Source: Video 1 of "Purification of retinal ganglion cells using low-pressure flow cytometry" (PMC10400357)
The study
The authors isolate retinal ganglion cells (RGCs) from postnatal day 2 Sprague Dawley rat retinas by Thy-1 immunopanning or by low-pressure fluorescence-activated sorting, and compare the purity, survival, neurite outgrowth and calcium signals of the cultured cells.

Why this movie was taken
It is one of four sample calcium recordings, covering the two isolation methods and two stimuli (100 mM KCl or 50 µM glutamate, added by pipette). The shared caption does not say which method or stimulus this file shows. RGCs were grown for 7 days on PDL-laminin glass-bottom dishes, loaded with the calcium dye FLIPR Calcium 5 and imaged at 10x with a GFP filter set, in solution containing 1.8 mM calcium. Single panel; the colours look like an intensity scale (dark blue low, green to yellow-white high), but no key is given. Baseline before the stimulus is 60 s in the caption but 100 s in the methods, which add 200 s after it. 300 frames; frame interval not stated; no printed clock or scale bar.

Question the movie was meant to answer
Does the calcium signal in the cultured RGCs change after the stimulus is added, and if so when, where and in which cells?

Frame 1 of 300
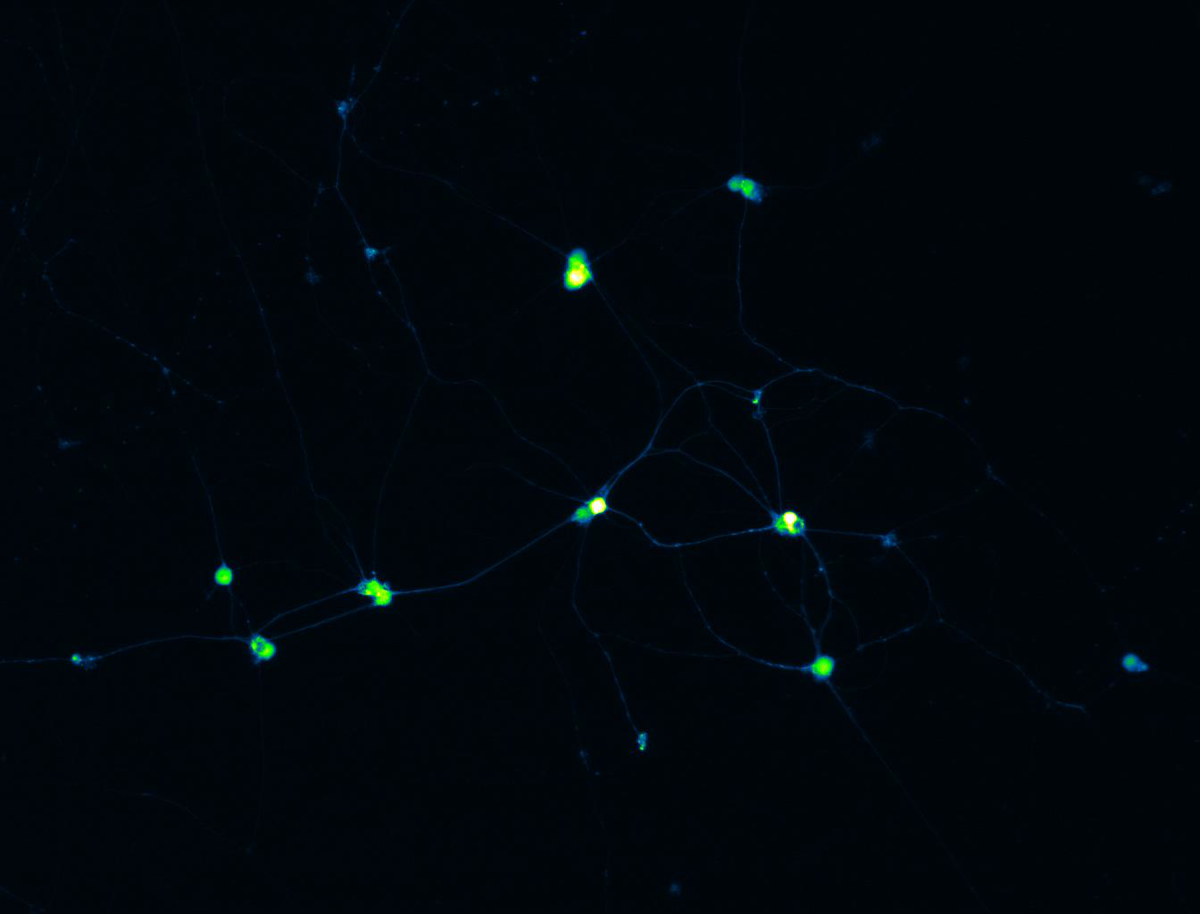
These retinal ganglion cells, purified from newborn rat retina, have spent a week on laminin rebuilding a sparse network. Their somata sit singly or in clumps of two or three, and long, thin, branching neurites run between them, some apparently bundled together. Without their normal bipolar and amacrine inputs, any drive must come from one another or from the bath.

At rest, neurons typically hold cytosolic calcium near 100 nM, against 1.8 mM outside, by pumping it out and into the ER. The experiment tests how they respond when that gradient is tapped. High KCl would depolarise every healthy cell and open voltage-gated calcium channels; glutamate would act through AMPA/kainate and NMDA receptors, with voltage-gated channels adding to the entry. Which stimulus is used here is not stated.

The network is presumably at baseline, before the stimulus. Calcium 5 signal is strong in the somata and weak in the neurites, largely because a soma holds more dye-filled cytoplasm. A few somata far outshine their immediate neighbours. They may have higher resting calcium, through activity or stress, but because the dye is single-wavelength, heavier loading or a rounder cell would look the same. Only change within each cell over time can separate these.

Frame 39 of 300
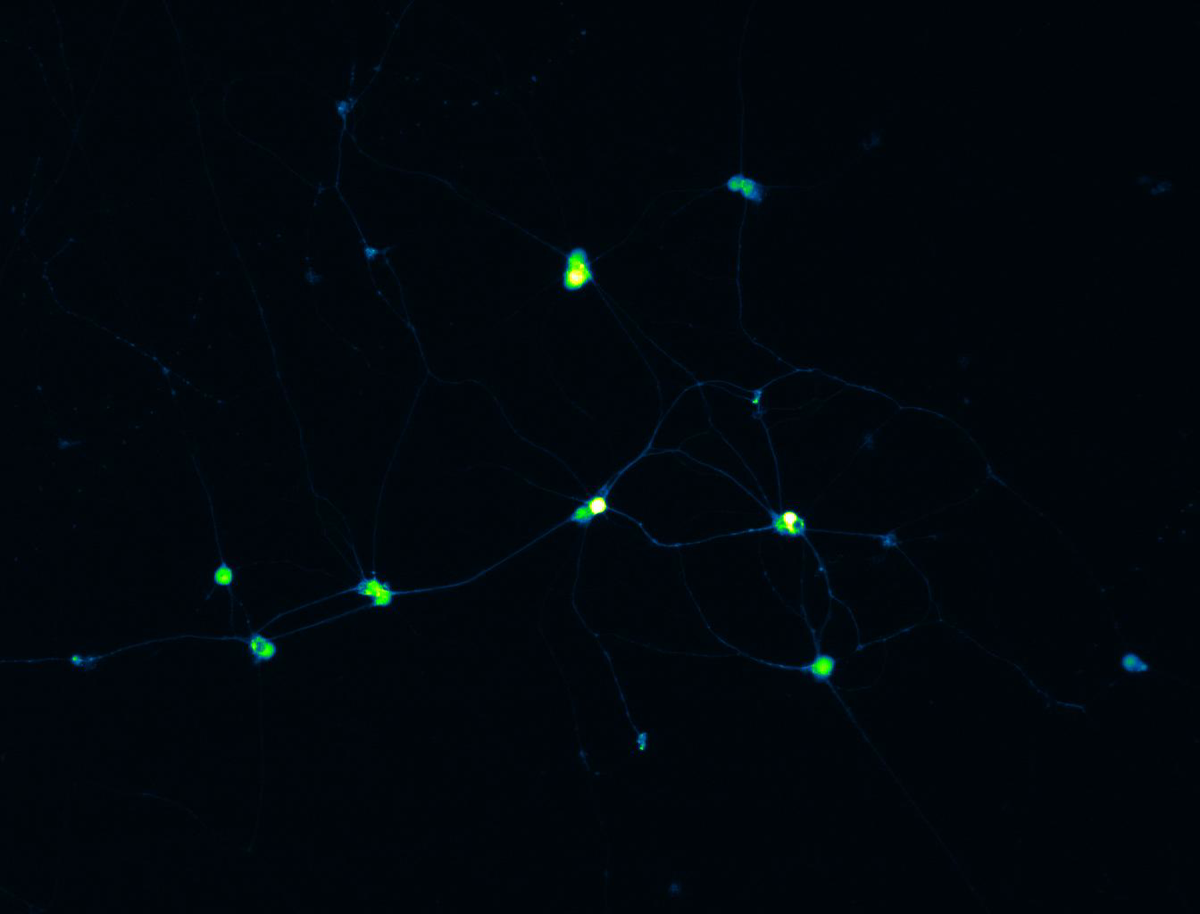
The retinal ganglion cells are still holding resting calcium overall, but a few are already flickering on their own. One solitary soma, beside the lowest left-hand clump, gains about a quarter in Calcium 5 signal by frames 6 to 12 and falls back by frame 38. The larger soma of that neighbouring clump crests about a tenth higher near frame 12, and one soma in the next clump along shows a small step near frame 16. Several other somata only drift down by a few percent, as slow bleaching would, so a lamp or focus change is unlikely; brief spike bursts opening voltage-gated channels are the likely source.

The few brightest somata stay near the top of the scale, where a further rise could be hidden, so higher calcium, heavier dye loading and rounder shape remain open for them.

No burst sweeps the whole network. In other work, purified ganglion cells grown without glia make few effective synapses, so weak coupling probably contributes. No soma steps up and stays up, so the stimulus has probably not arrived.

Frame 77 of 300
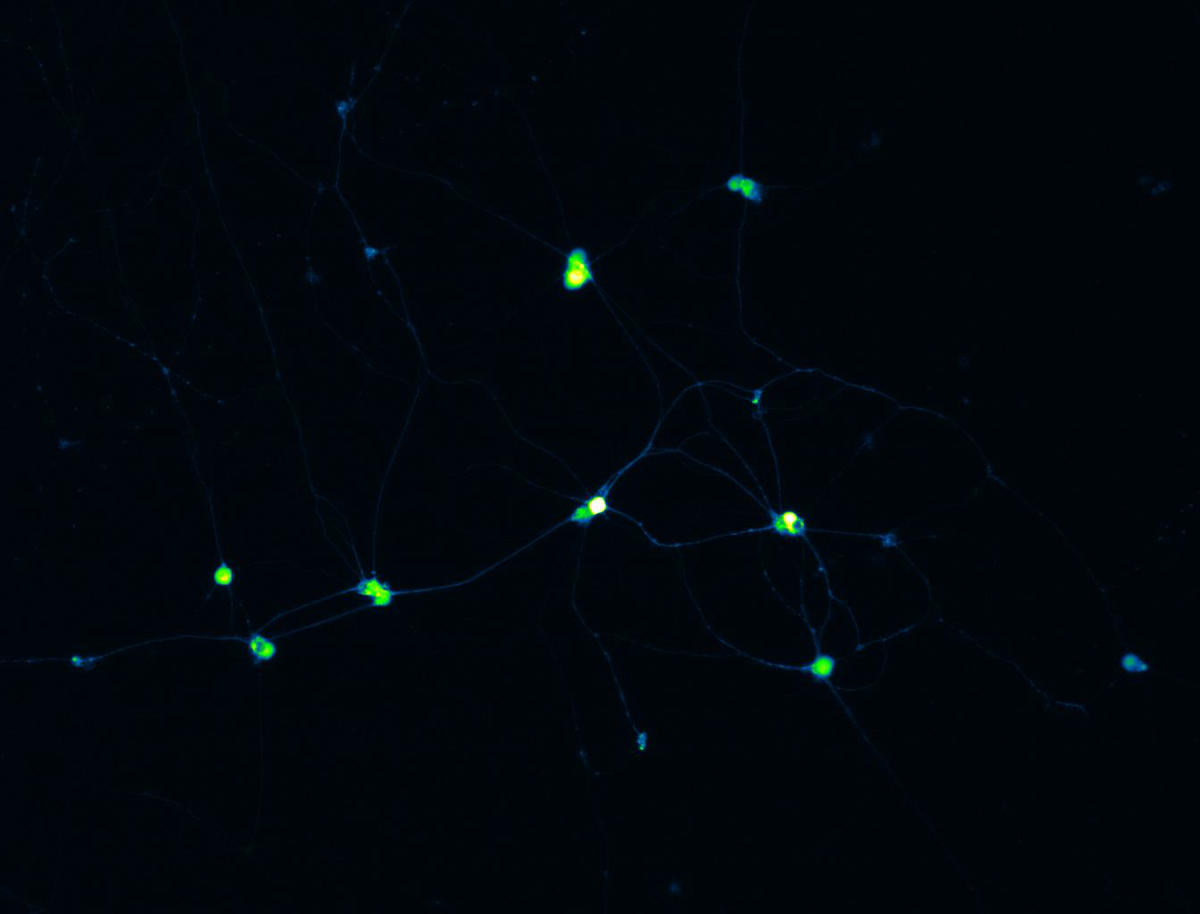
Spontaneous calcium activity now shows clearly in one retinal ganglion cell and weakly in several others. The solitary soma climbs slowly from about frame 38, gains nearly half in Calcium 5 signal, peaks near frames 52 to 57 and declines by about frame 69, then is slightly brighter again at frame 77. The larger soma in the clump beside it steps up by about an eighth at frames 52 to 55 and decays over the next dozen frames. The next clump shows a small step near frame 59, the isolated soma at the far edge a broad small crest near frame 58, and one soma of the upper right-hand clump a step near frame 68.

A quick step with a slower decline fits spike bursts opening voltage-gated calcium channels, followed by pumps and exchangers clearing the load; release from the ER is an alternative. The solitary soma's slower climb may be a run of smaller bursts adding up. The near-coincident step beside it could mean weak coupling or chance, since most other somata hold steady. That steadiness argues against the stimulus or a focus drift.

Many fine neurites look clearer at frame 77, but without a matching rise in most somata this could be focus or video compression.

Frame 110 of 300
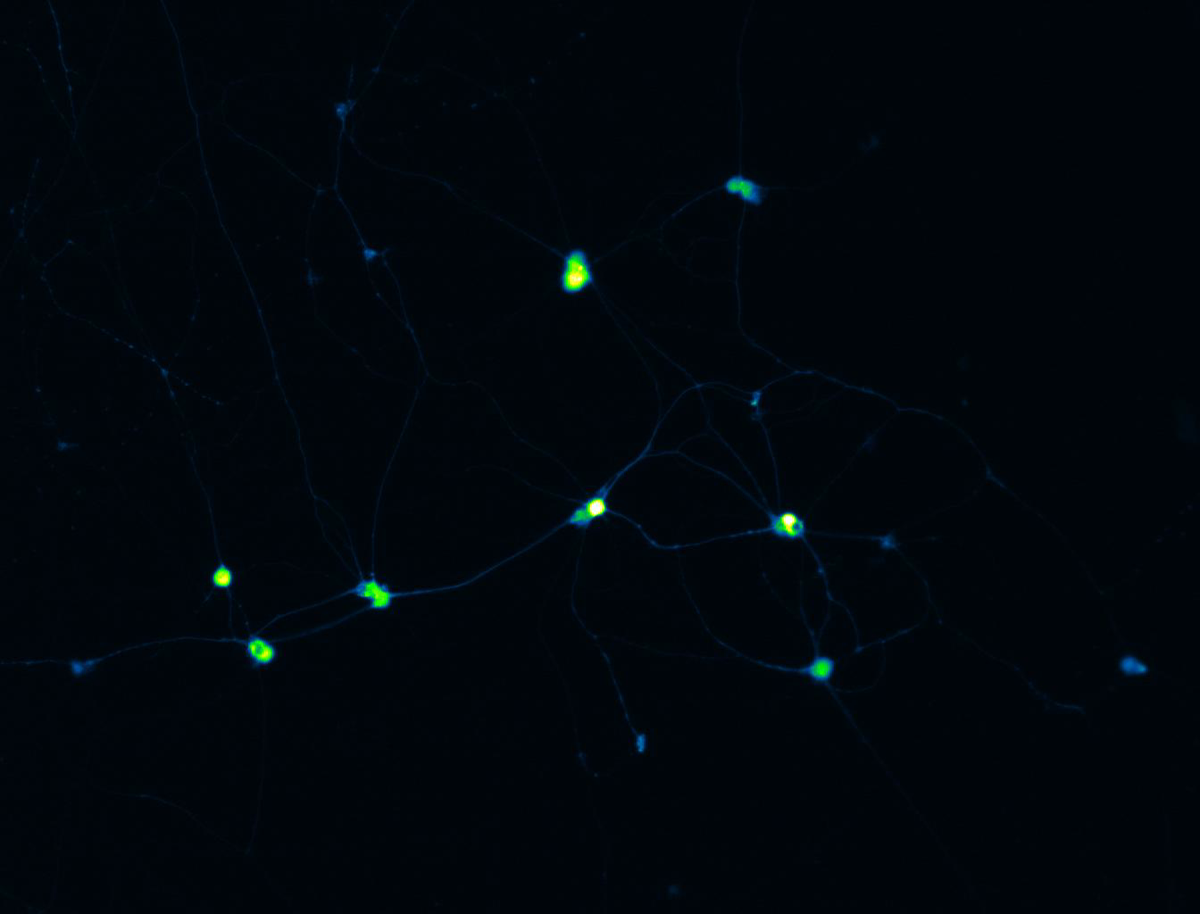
The retinal ganglion cells go on firing sparsely, and then the bath is disturbed. At frames 83 to 85 the two left-hand clumps, which are joined by long parallel neurites, step up together by about a tenth in Calcium 5 signal, with a smaller rise in an upper clump. This is the best candidate so far for activity shared between connected cells, although one coincidence could be chance. The solitary soma then makes another large rise, starting near frame 100 and peaking at frame 105.

Loose material begins to move at frame 104 and the attached network shifts from frame 105, suggesting flow from the pipette. The solitary cell's rise starts a few frames before that, so another spontaneous burst is likelier than the stimulus or shear. If frames were taken once per second, the disturbance fits the 100 s baseline.

From frame 105 to 109 every measured soma dims, most by about a tenth to a third, as much of the network blurs, so this is focus loss rather than calcium falling; the solitary cell's decline cannot be told apart from it. Against this dimming, the lowest left-hand clump rises clearly at frame 110, probably the first cells to feel the stimulus.

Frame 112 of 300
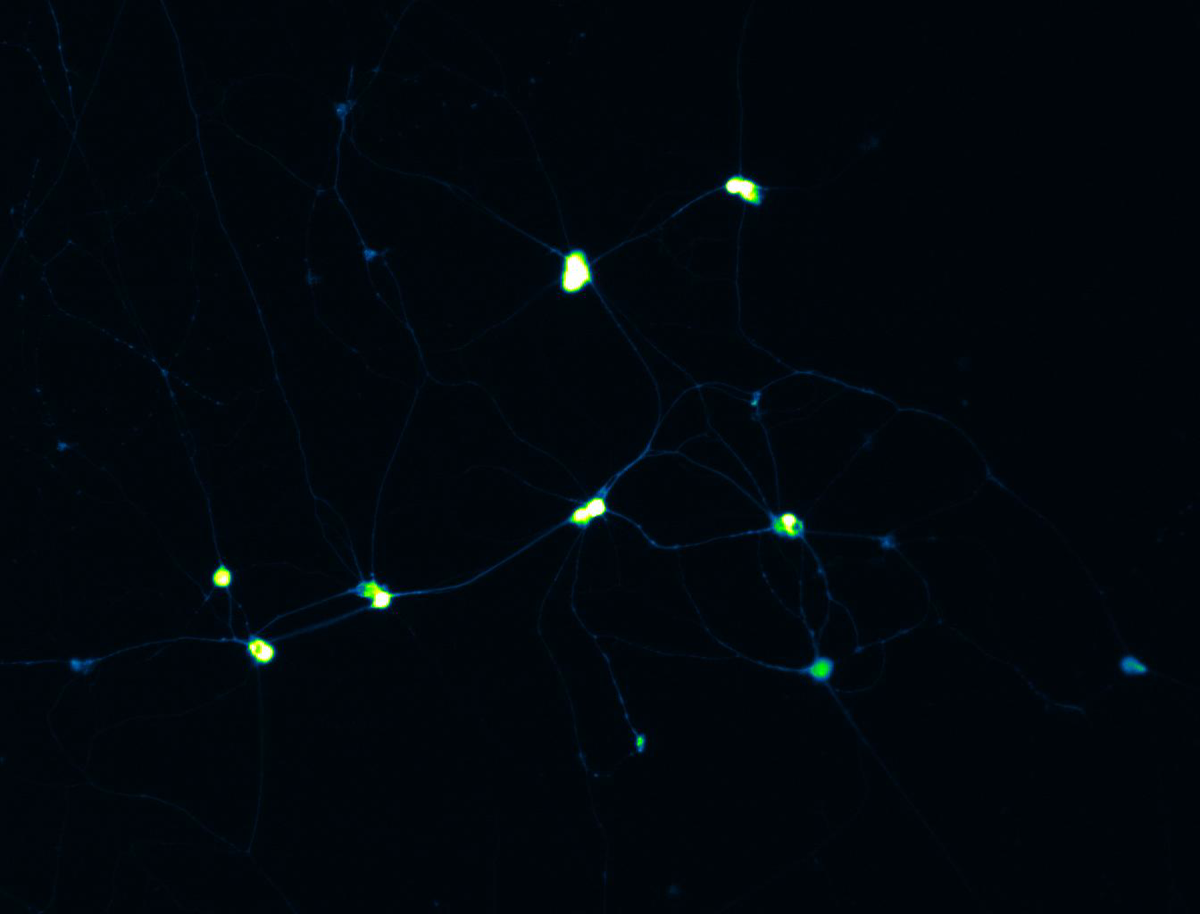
The stimulus has now probably reached many of the retinal ganglion cells, because separate clumps load with calcium almost together. The lowest left-hand clump, already rising at frame 110, is followed by both upper clumps at frame 111, and the brighter soma in each upper clump is at or near the top of the scale by frame 112. The dimmer soma of the central pair and one soma of the clump to its left climb over the same frames, and the solitary soma turns upward again. Clumps this far apart rising within two frames point to a shared bath signal; the slight lag may reflect mixing or different thresholds.

Such a fast climb fits calcium entry through voltage-gated channels, with glutamate receptors contributing if glutamate was used. Many neurites brighten alongside their somata. The small bright body on the neurite below the central pair also jumps at frames 111 and 112, so it is probably a living swelling of a neurite or small cell rather than inert debris.

Touching somata differ, which argues against refocusing as the whole cause. The soma below the right-hand clump and the isolated soma at the far edge barely change yet. Already saturated somata cannot be judged.

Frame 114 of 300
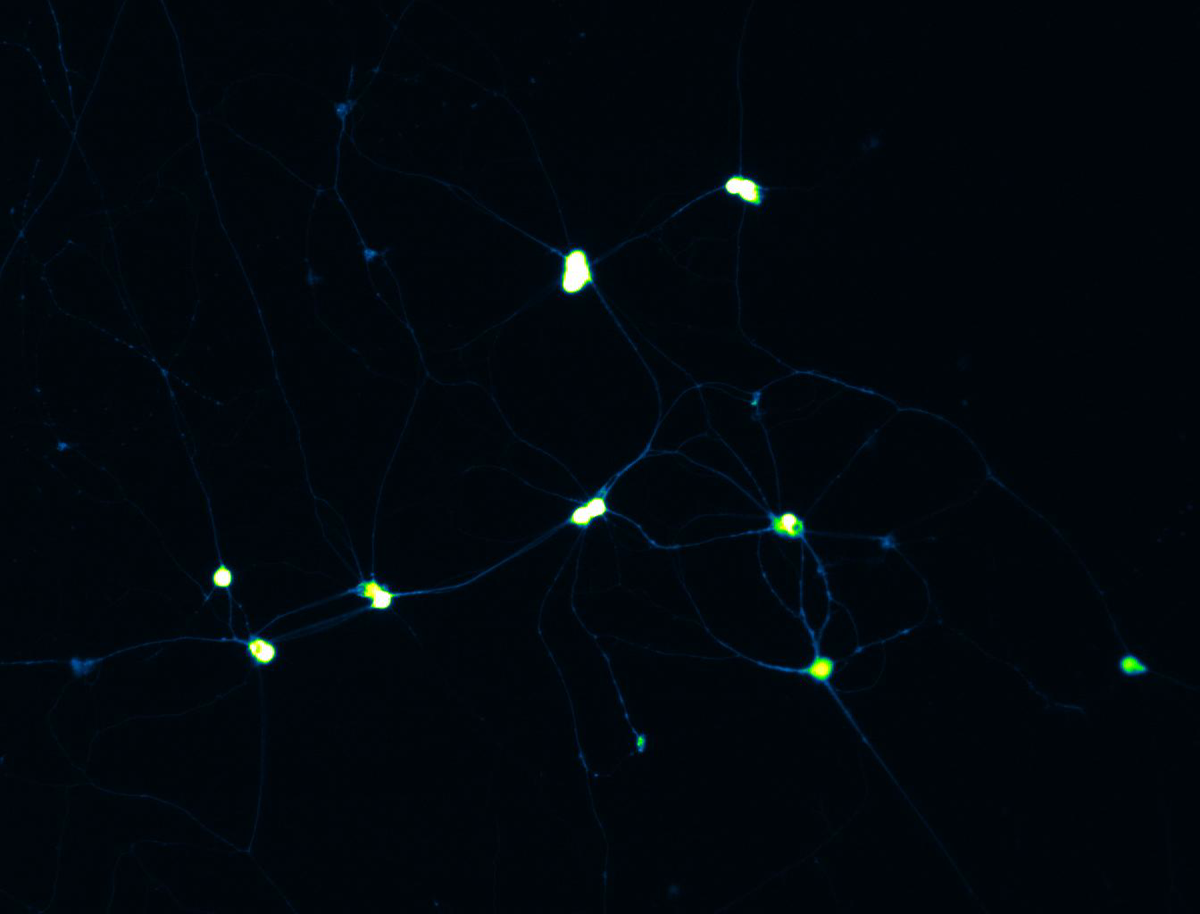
The calcium response is now recruiting the late cells. The solitary soma below the right-hand clump, barely changed at frame 112, gains Calcium 5 signal at frames 113 and 114, and the isolated soma at the far edge climbs from dim to clearly bright. The dimmer part of the right-hand clump joins them, rising steadily through frame 114. All of these can respond and were only delayed. The upper clumps reach or stay near the top of the scale, so their calcium has not visibly fallen, though saturation hides any further rise.

The late soma's attached neurites brighten with it, including the long process leading away, which nearly doubles by frame 114. That pairing fits voltage-gated calcium entry along soma and neurites, probably joined by receptor entry if glutamate was used. In rat retina, depolarisation-evoked calcium signals in ganglion cell axons run through L-type channels, while the soma also uses N-, P/Q- and T-type channels (PMC3885580).

The late cells all lie on the same side of the network, which favours slower delivery of the stimulus there over differences in health, though threshold differences may add to it. The small body below the central pair holds its raised signal.

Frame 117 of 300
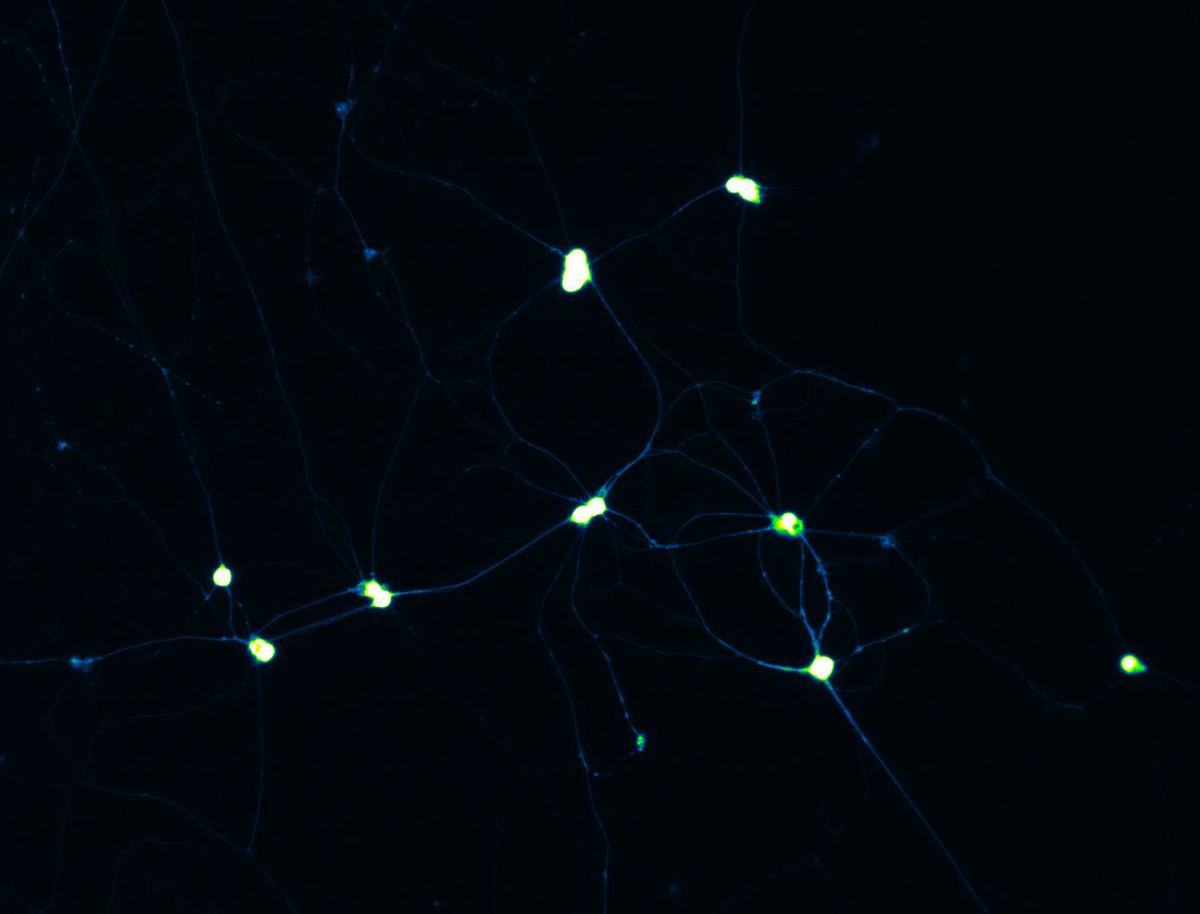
The late retinal ganglion cells have now caught up, so nearly every soma that can be judged holds high calcium. The solitary soma below the right-hand clump climbs fastest, reaching the top of the scale by frame 115. The isolated soma at the far edge rises over the same frames, and the dimmer soma of the clump left of the central pair follows by frame 116. Their large responses suggest that they were mainly reached later or crossed threshold later, rather than being poorly excitable.

The dimmer part of the right-hand clump peaks at about the same time, well above its baseline, so it is a responding cell too. The small body below the central pair keeps its modest gain of about a third. It may be a thin compartment with little room for dye, or only partly healthy.

No responding soma visibly dims. Continued entry through voltage-gated channels, with glutamate receptors if glutamate was used, is probably matching or outpacing removal, though saturation would mask a modest decline. The late soma's long process peaks near frame 116, which supports calcium entry along the neurite. Thin neurites elsewhere sharpen together as the network comes back into focus, so part of their gain is optical.

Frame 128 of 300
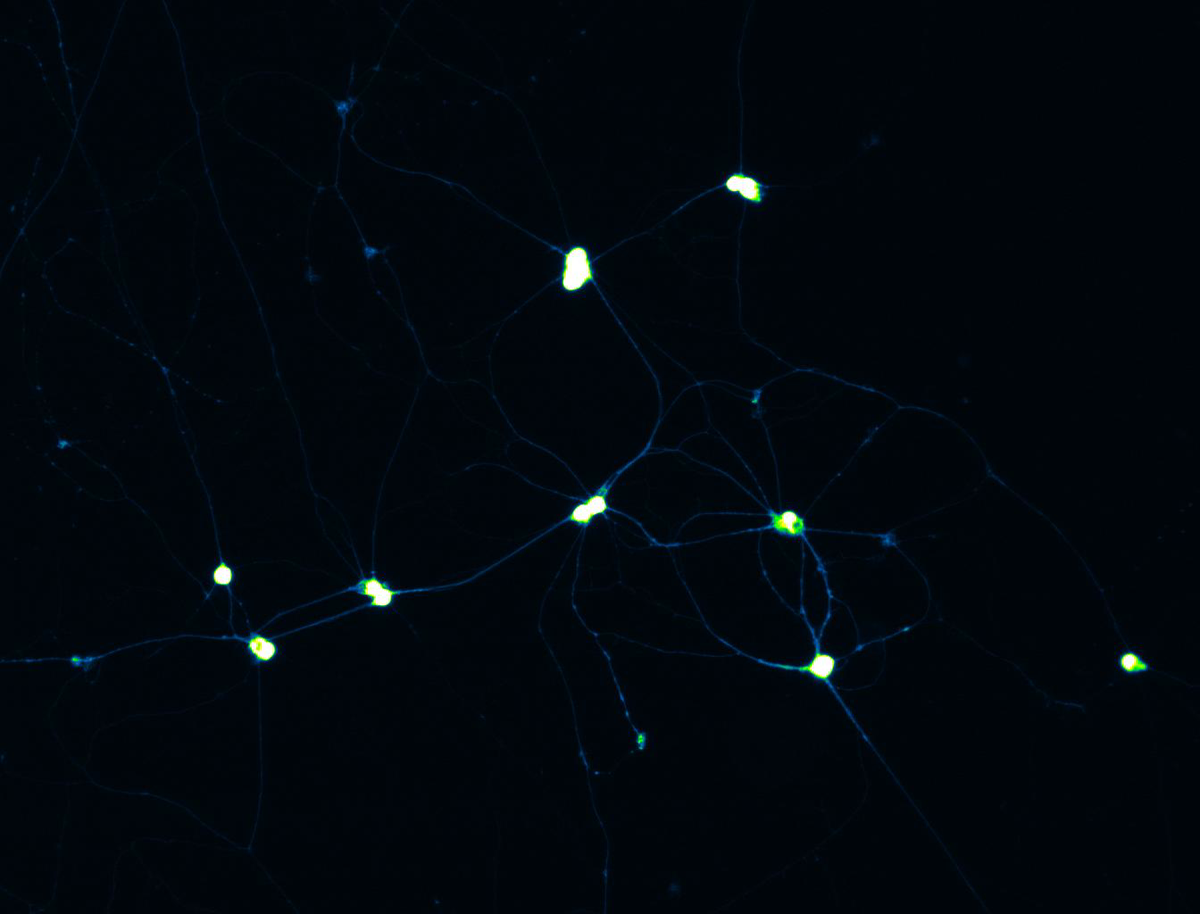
The retinal ganglion cells settle into a sustained calcium phase in which the somata hold and some thin processes let go. Nearly every soma that responded stays at or near the top of the scale, with no oscillation. The once spontaneously active solitary soma, whose earlier rises came and went, now stays bright throughout, so its drive is lasting rather than a brief burst.

The late soma's long process behaves differently: it loses more than a third of its rise within about twelve frames of its peak while the soma stays saturated. Neurites elsewhere hold steady and focus is stable, so this is probably real calcium clearance. Thin neurites have much membrane per volume for pumps and exchangers, and their channels may inactivate. The dimmer part of the right-hand clump also overshoots and drops back by about a tenth before levelling, and one soma of the clump left of the central pair begins to fade.

Continued entry, probably through slowly inactivating L-type channels plus glutamate receptors if glutamate was used, appears to balance pumps, exchangers and mitochondria in most somata. Saturation could hide a slow drift either way, and the plateau does not identify the stimulus. The small body below the central pair fades only slightly.

